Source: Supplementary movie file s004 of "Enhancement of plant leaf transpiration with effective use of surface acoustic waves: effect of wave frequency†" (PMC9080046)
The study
The authors apply surface acoustic waves (SAW) at 10, 15 or 20 MHz to the margin of living Epipremnum aureum (Scindapsus) leaves and ask whether wave frequency affects water transport and transpiration.

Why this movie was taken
It appears to be one of a set with one leaf per frequency. The file has no caption; from the file order it is probably 20 MHz, but this is not certain. The leafstalk was cut to about 7 cm and stood in blue food dye diluted 1:5 in water, so blue or darker colour reports where dye solution has been carried. The leaf edge is taped onto a PDMS sheet on the SAW device. It is a single colour camera view of the leaf margin, with 13 frames matching the stated 10 min intervals over 2 h of SAW. Room conditions were 25 °C and 40% humidity. There is no printed clock or scale bar; part of a printed label shows below the leaf.

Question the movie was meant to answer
Does the distribution of dye in the leaf change during SAW exposure, and if so where and when?

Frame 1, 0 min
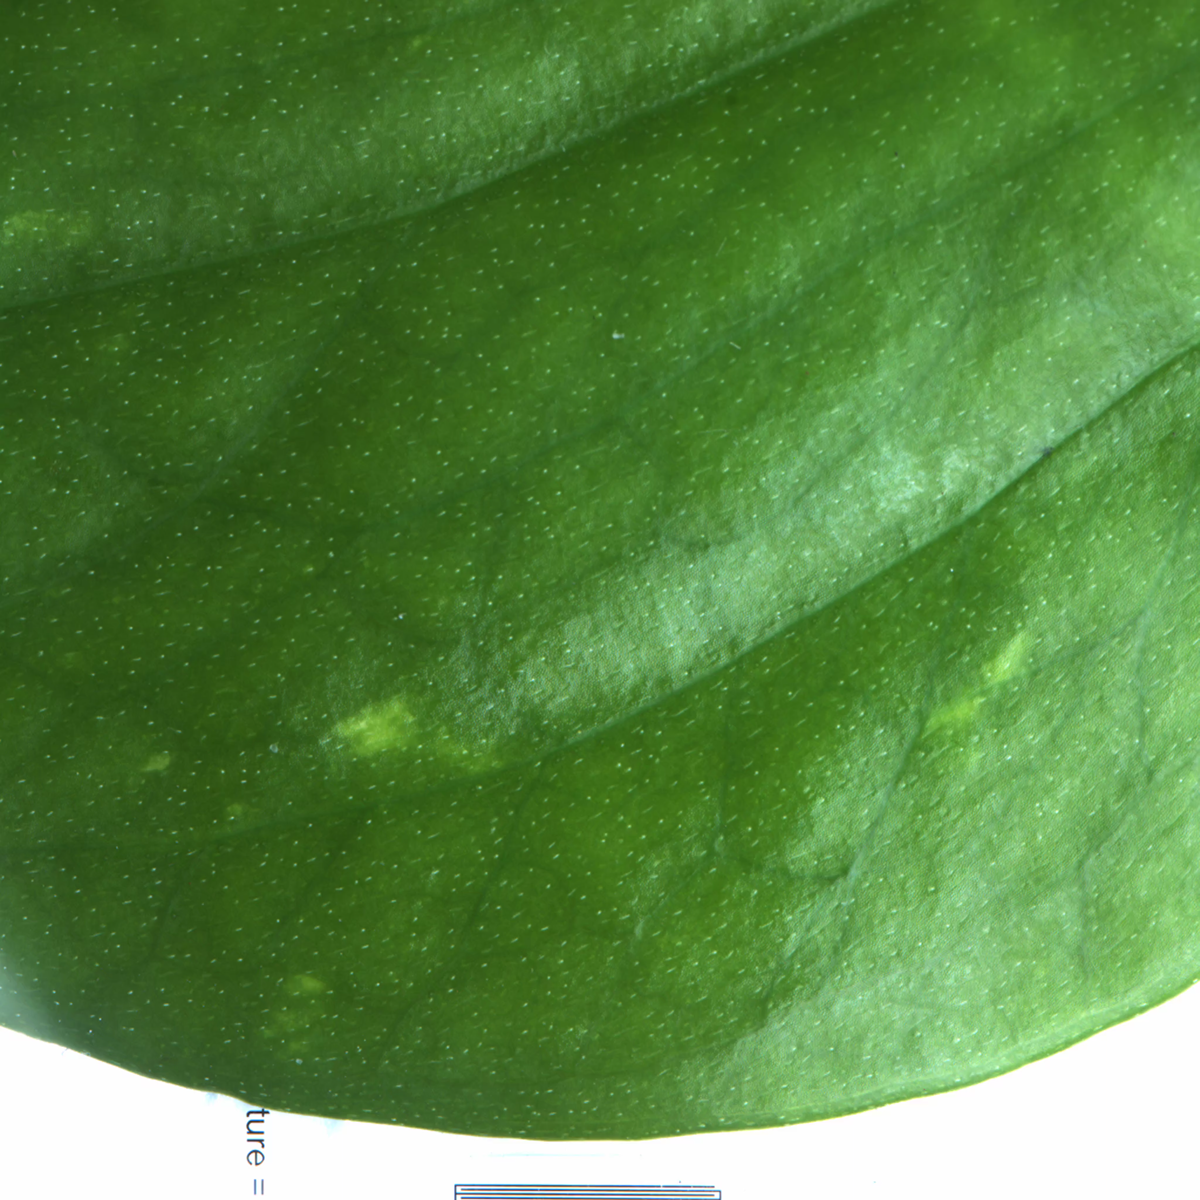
A cut pothos leaf is acting as a wick: its severed xylem can draw dye solution up the leafstalk and spread it through the lateral veins that curve toward the margin, with finer veins linking them. The pull normally comes from evaporation off wet mesophyll walls into the leaf's air spaces and out through stomata, which puts the xylem water under tension. Water leaves as vapour but dye cannot, so dye should build up in vein endings and neighbouring walls where flow is strong or where liquid escapes the xylem. Surface acoustic waves entering at the margin could raise that flow by warming the tissue, by vibrating it or by altering stomatal opening; colour alone would not separate these.

At the start, the blade looks intact and flat, without wilting. The major veins and several finer branches read as slightly darker lines, but no distinct dye-filled network or stained patch stands out from the chlorophyll-rich mesophyll. The darker veins may simply be vascular tissue with few chloroplasts, so they do not prove dye arrival. The yellow-green patches are probably variegation, where cells hold less chlorophyll, and they offer a paler background against which dye could show. Surface sheen toward one side could hide faint staining.

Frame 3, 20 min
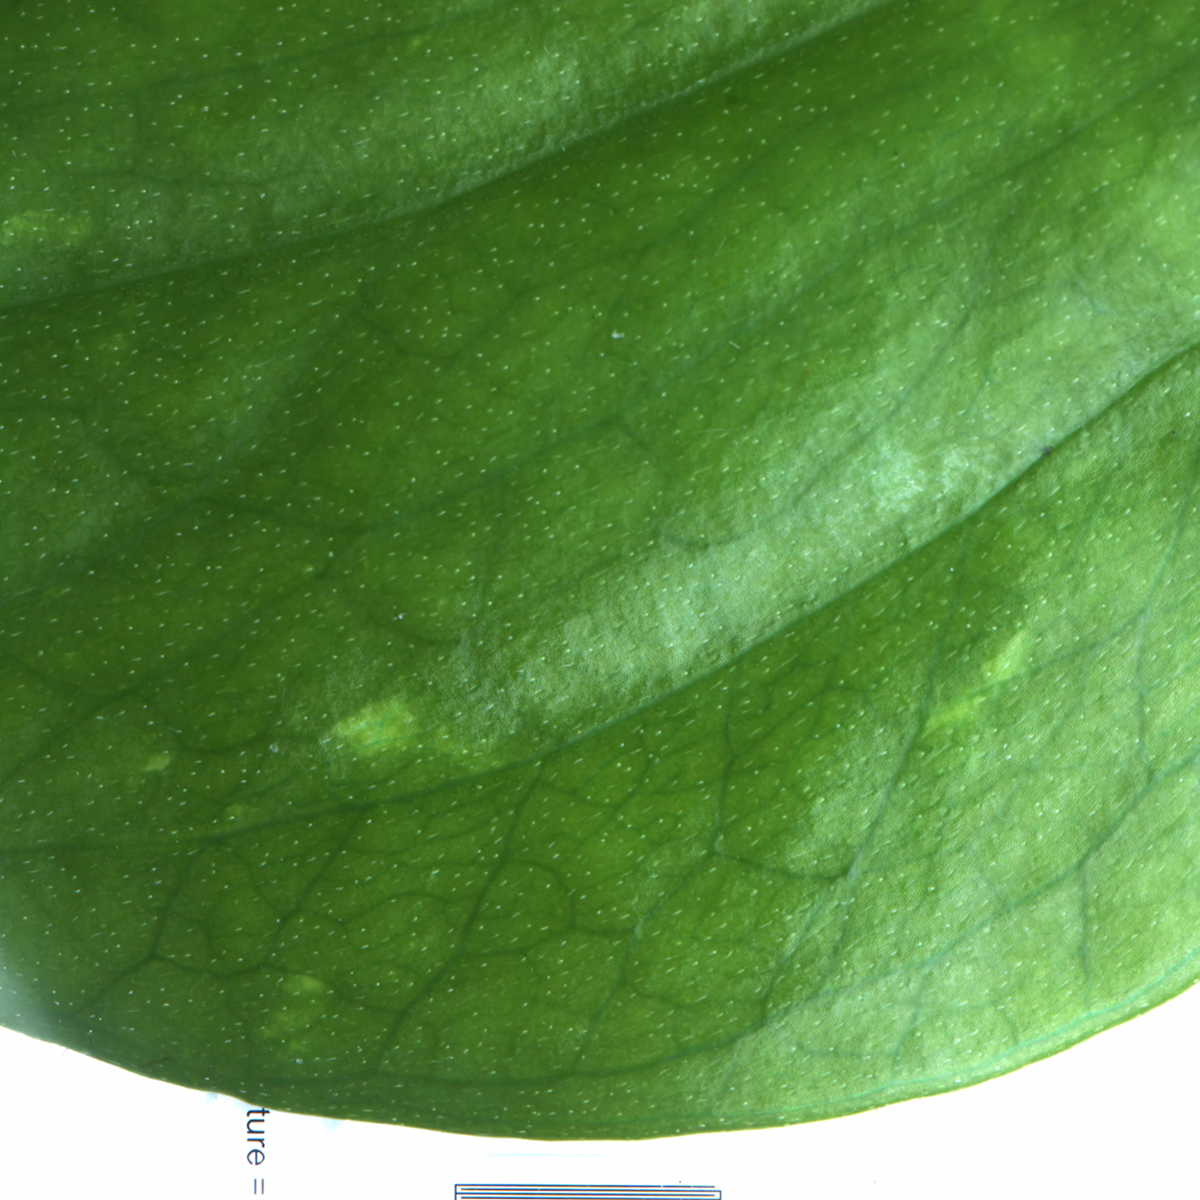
The xylem is now delivering dye solution through the blade to its margin, and it reaches the wider interior veins before the marginal mesh. Interior veins gain most of their first contrast by 10 min, when the branches running toward the edge are only slightly darker and a faint blue-green strand shows near the margin. The marginal network fills mainly in the second ten minutes: by 20 min its branches stand out, closed loops of finer veins have appeared between them, and a blue-green line marks the vein just inside the leaf edge. Veins that were barely visible have gained contrast, so chlorophyll-poor vascular tissue alone cannot explain them; the slight overall brightening would not add this blue-green tint either.

The order fits bulk flow from wider to narrower conduits, probably drawn by evaporation, with the loops offering several routes to the edge. Dye still looks confined to veins, with no spreading stain in the mesophyll. Ordinary transpiration could produce this filling, so it does not by itself show a SAW effect.

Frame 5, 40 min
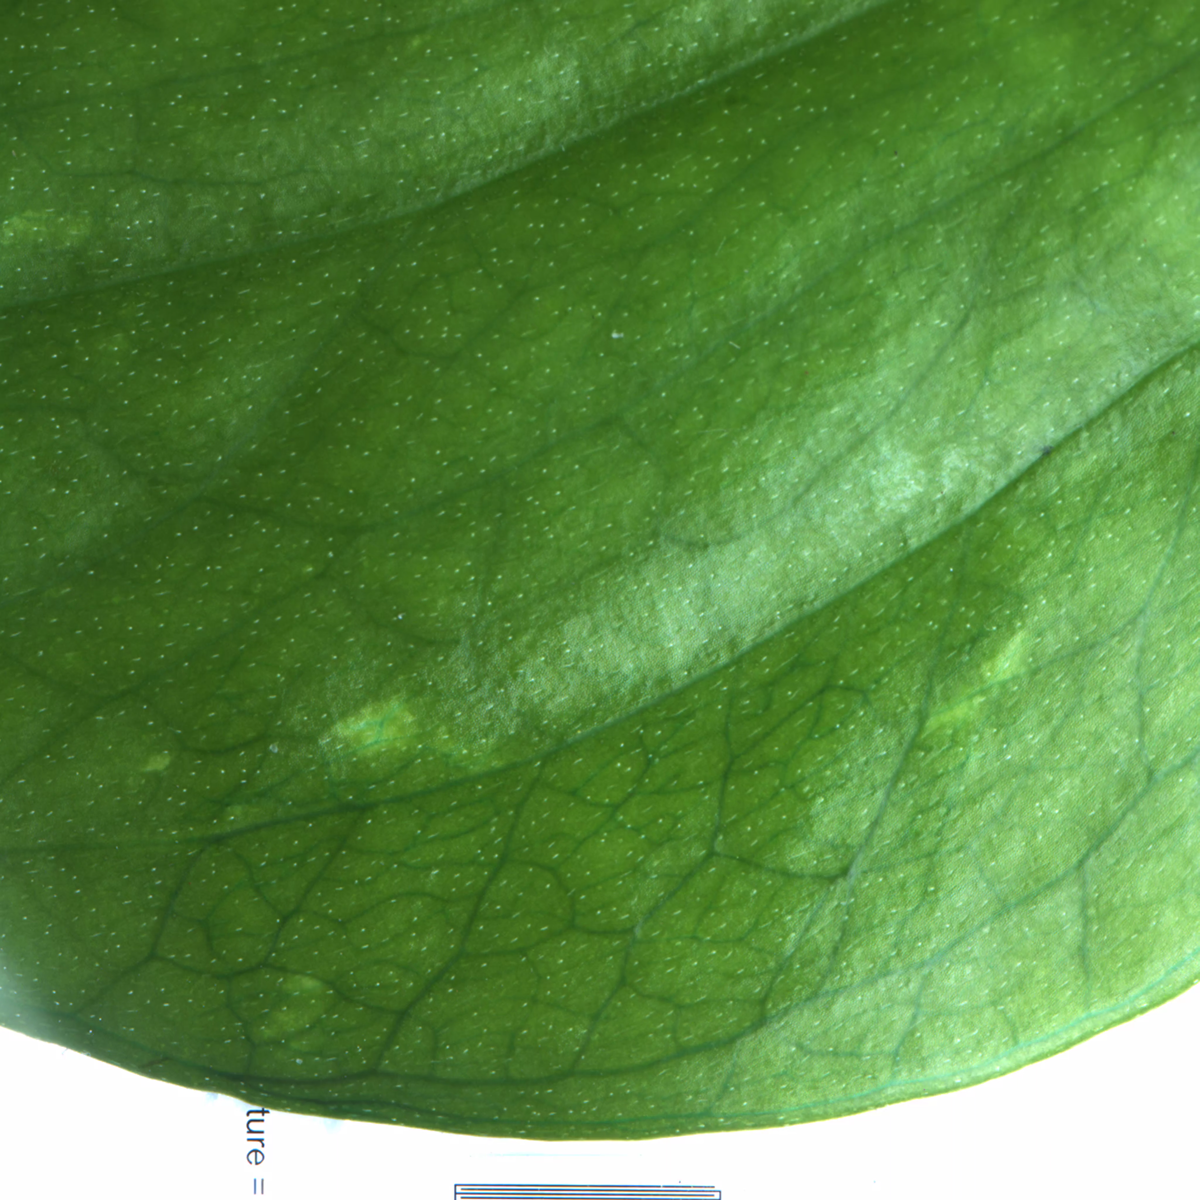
Dye solution is now entering the finest veins of the marginal sector, the branches through which a leaf normally hands most of its water to the mesophyll. Between the outermost lateral vein and the leaf edge, the open loops seen at 20 min gain thin cross-links and short branches by 30 min, and these sharpen into a denser mesh by 40 min. The larger branches darken too, so their xylem is probably still receiving dye as evaporation removes water and leaves dye behind. Fine tinted strands also become clearer within the pale variegated patch, where sparse chlorophyll makes dye a better explanation than shading.

Several veins running parallel along the edge darken most strongly on one side, while the interior blade fills more weakly. That bias could reflect SAW acting at the margin, but vein layout, tissue thickness or sheen could also produce it. No stain visibly spreads between the veins, so dye still appears to be retained in or close to the xylem.

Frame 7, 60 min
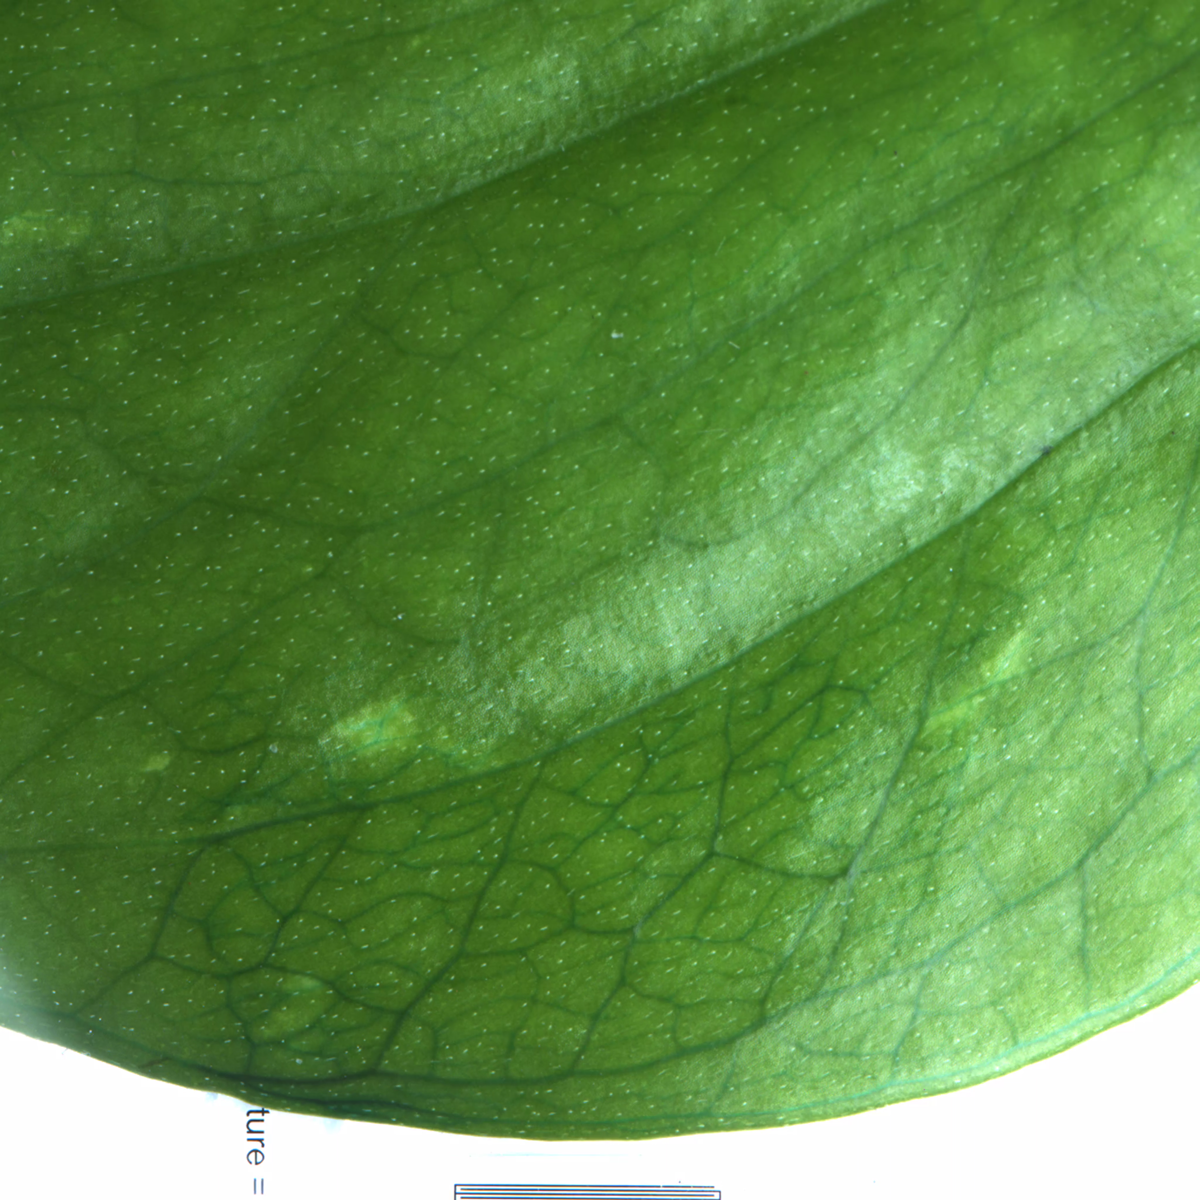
The marginal veins are still gaining dye, but the leaf is now mostly loading routes that were already open. From 40 to 60 min the main branches and loops keep the same layout, while the finest cross-links between the outermost lateral vein and the edge darken steadily, and short side branches inside the loops become easier to follow. The strongest gain remains in the mesh and the parallel edge veins on the side that was already darkest. Interior veins gain only a little contrast, and the paler side of the margin changes little beyond slight brightening.

Continued darkening without many new paths suggests that solution is still arriving and that dye is concentrating as water evaporates, or is binding to xylem walls; colour cannot separate these. Some fine veins look broader, perhaps because dye is entering adjoining walls, but no stain clearly fills the mesophyll between them. The blade stays flat, so there is no visible sign of wilting. The persistent one-sided bias still fits either SAW or unequal vein supply.

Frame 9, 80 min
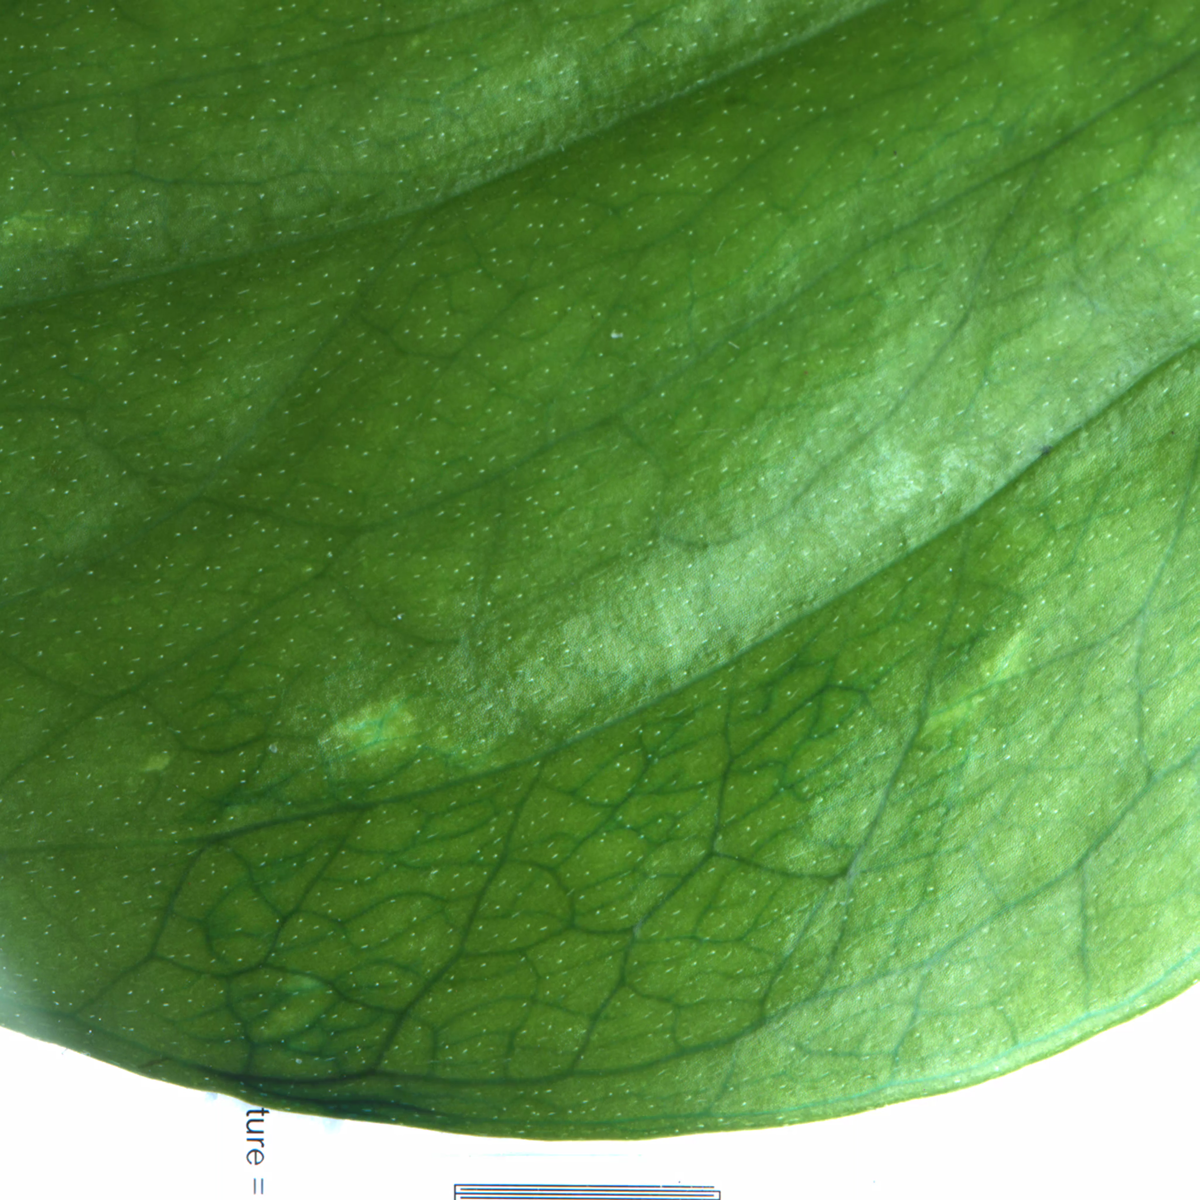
Dye is probably leaking from the finest marginal veins into the cell walls beside them, as well as building up inside the xylem. In the small loops nearest the edge, on the side that was already darkest, the vein endings take on a softer blue-green fringe, clearest around the chlorophyll-poor patch there. The parallel veins beside these loops also begin to merge as the strip between them darkens. Deeply stained tissue, at least a third darker than at 20 min relative to the interior blade, covers about five times more area at 80 than at 60 min. Overall brightness is almost the same at both times, and the larger branches gain only a little.

This fits water leaving minor veins through the bundle sheath and mesophyll walls, with dye carried a short way and then held back as the water evaporates. Blurring from dye deeper in the blade could look similar. Most mesophyll elsewhere remains unstained and the interior veins gain little, so the effect is local. In earlier work SAW raised local dye delivery in leaves, including this species (PMC5374464), so an acoustic effect at the margin is plausible. The darkest stretch is centred to one side of the electrodes, however, and without an untreated leaf ordinary accumulation where flow ends remains possible.

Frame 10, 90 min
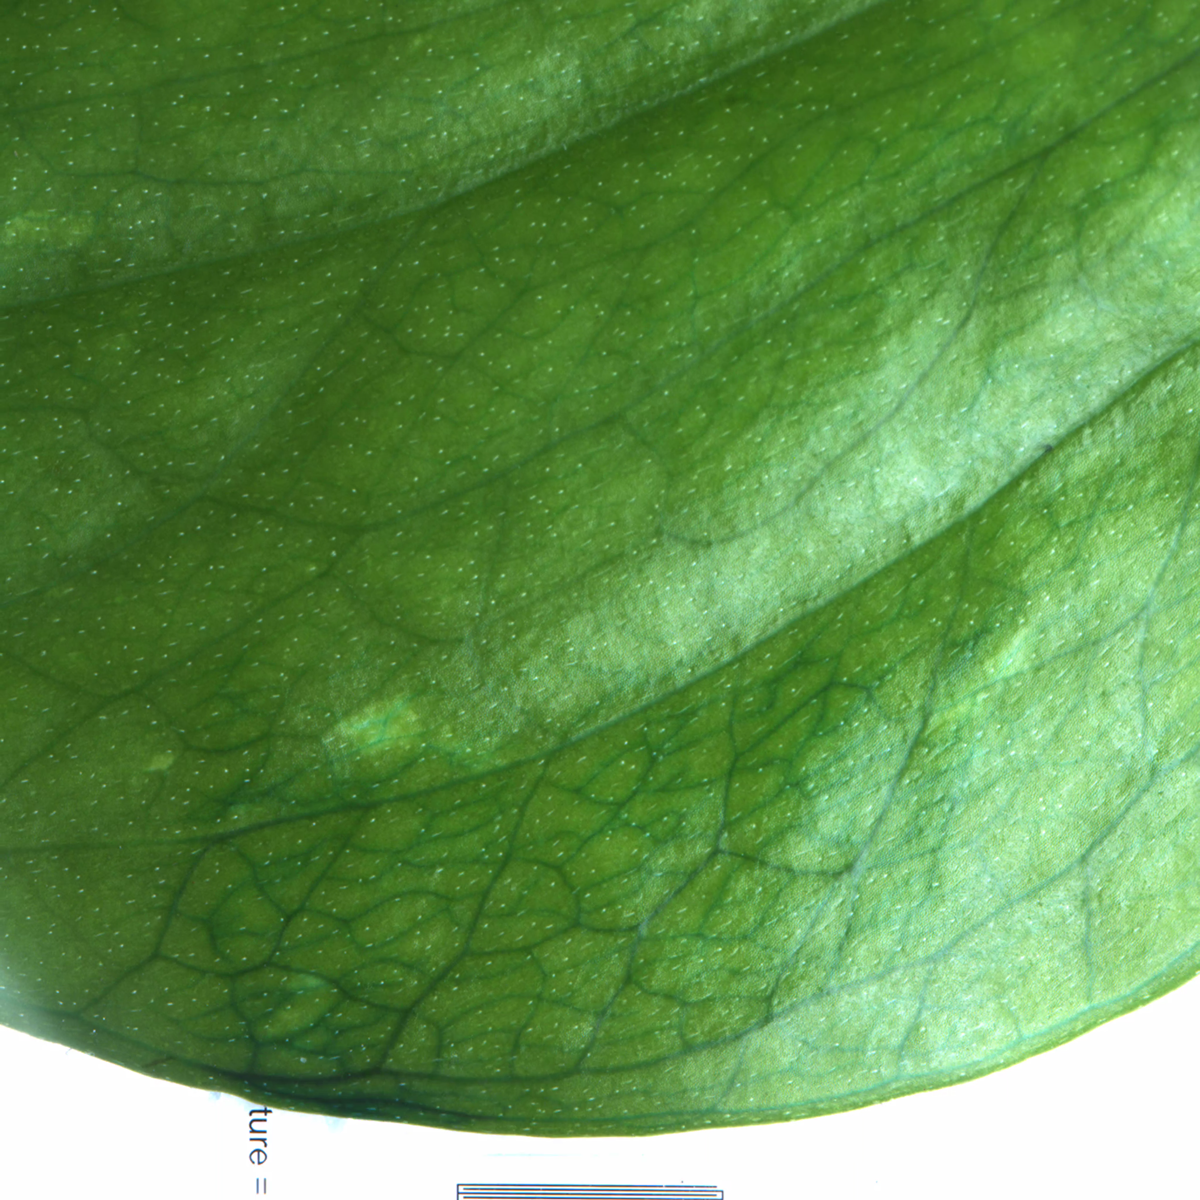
Dye continues to collect at the darkest edge while the preparation makes one sudden small movement. Between 80 and 90 min the strip holding the parallel marginal veins darkens about as much as in the previous ten minutes, so loading there has not reached a plateau, although contrast of the veins in the wider mesh has nearly stopped rising. Dye is now probably adding more to tissue around these vein endings than to the veins themselves.

The printed lettering and SAW electrodes shift together in the frame, and the leaf moves slightly further, most on the paler side of the marginal sector. The epidermis there also looks more pebbled and reflective. Movement of the device and leaf together points to a disturbance of the setup, with the blade slipping or tilting at the tape; a fall in mesophyll turgor could have contributed, but the frames do not show wilting. The greyer look of the larger veins on the paler side is surface glare, so it does not mean dye is washing out. Finer veins in the interior look clearer in this same step, which a changed angle or lighting could explain without new dye. Most mesophyll still shows no clear stain.

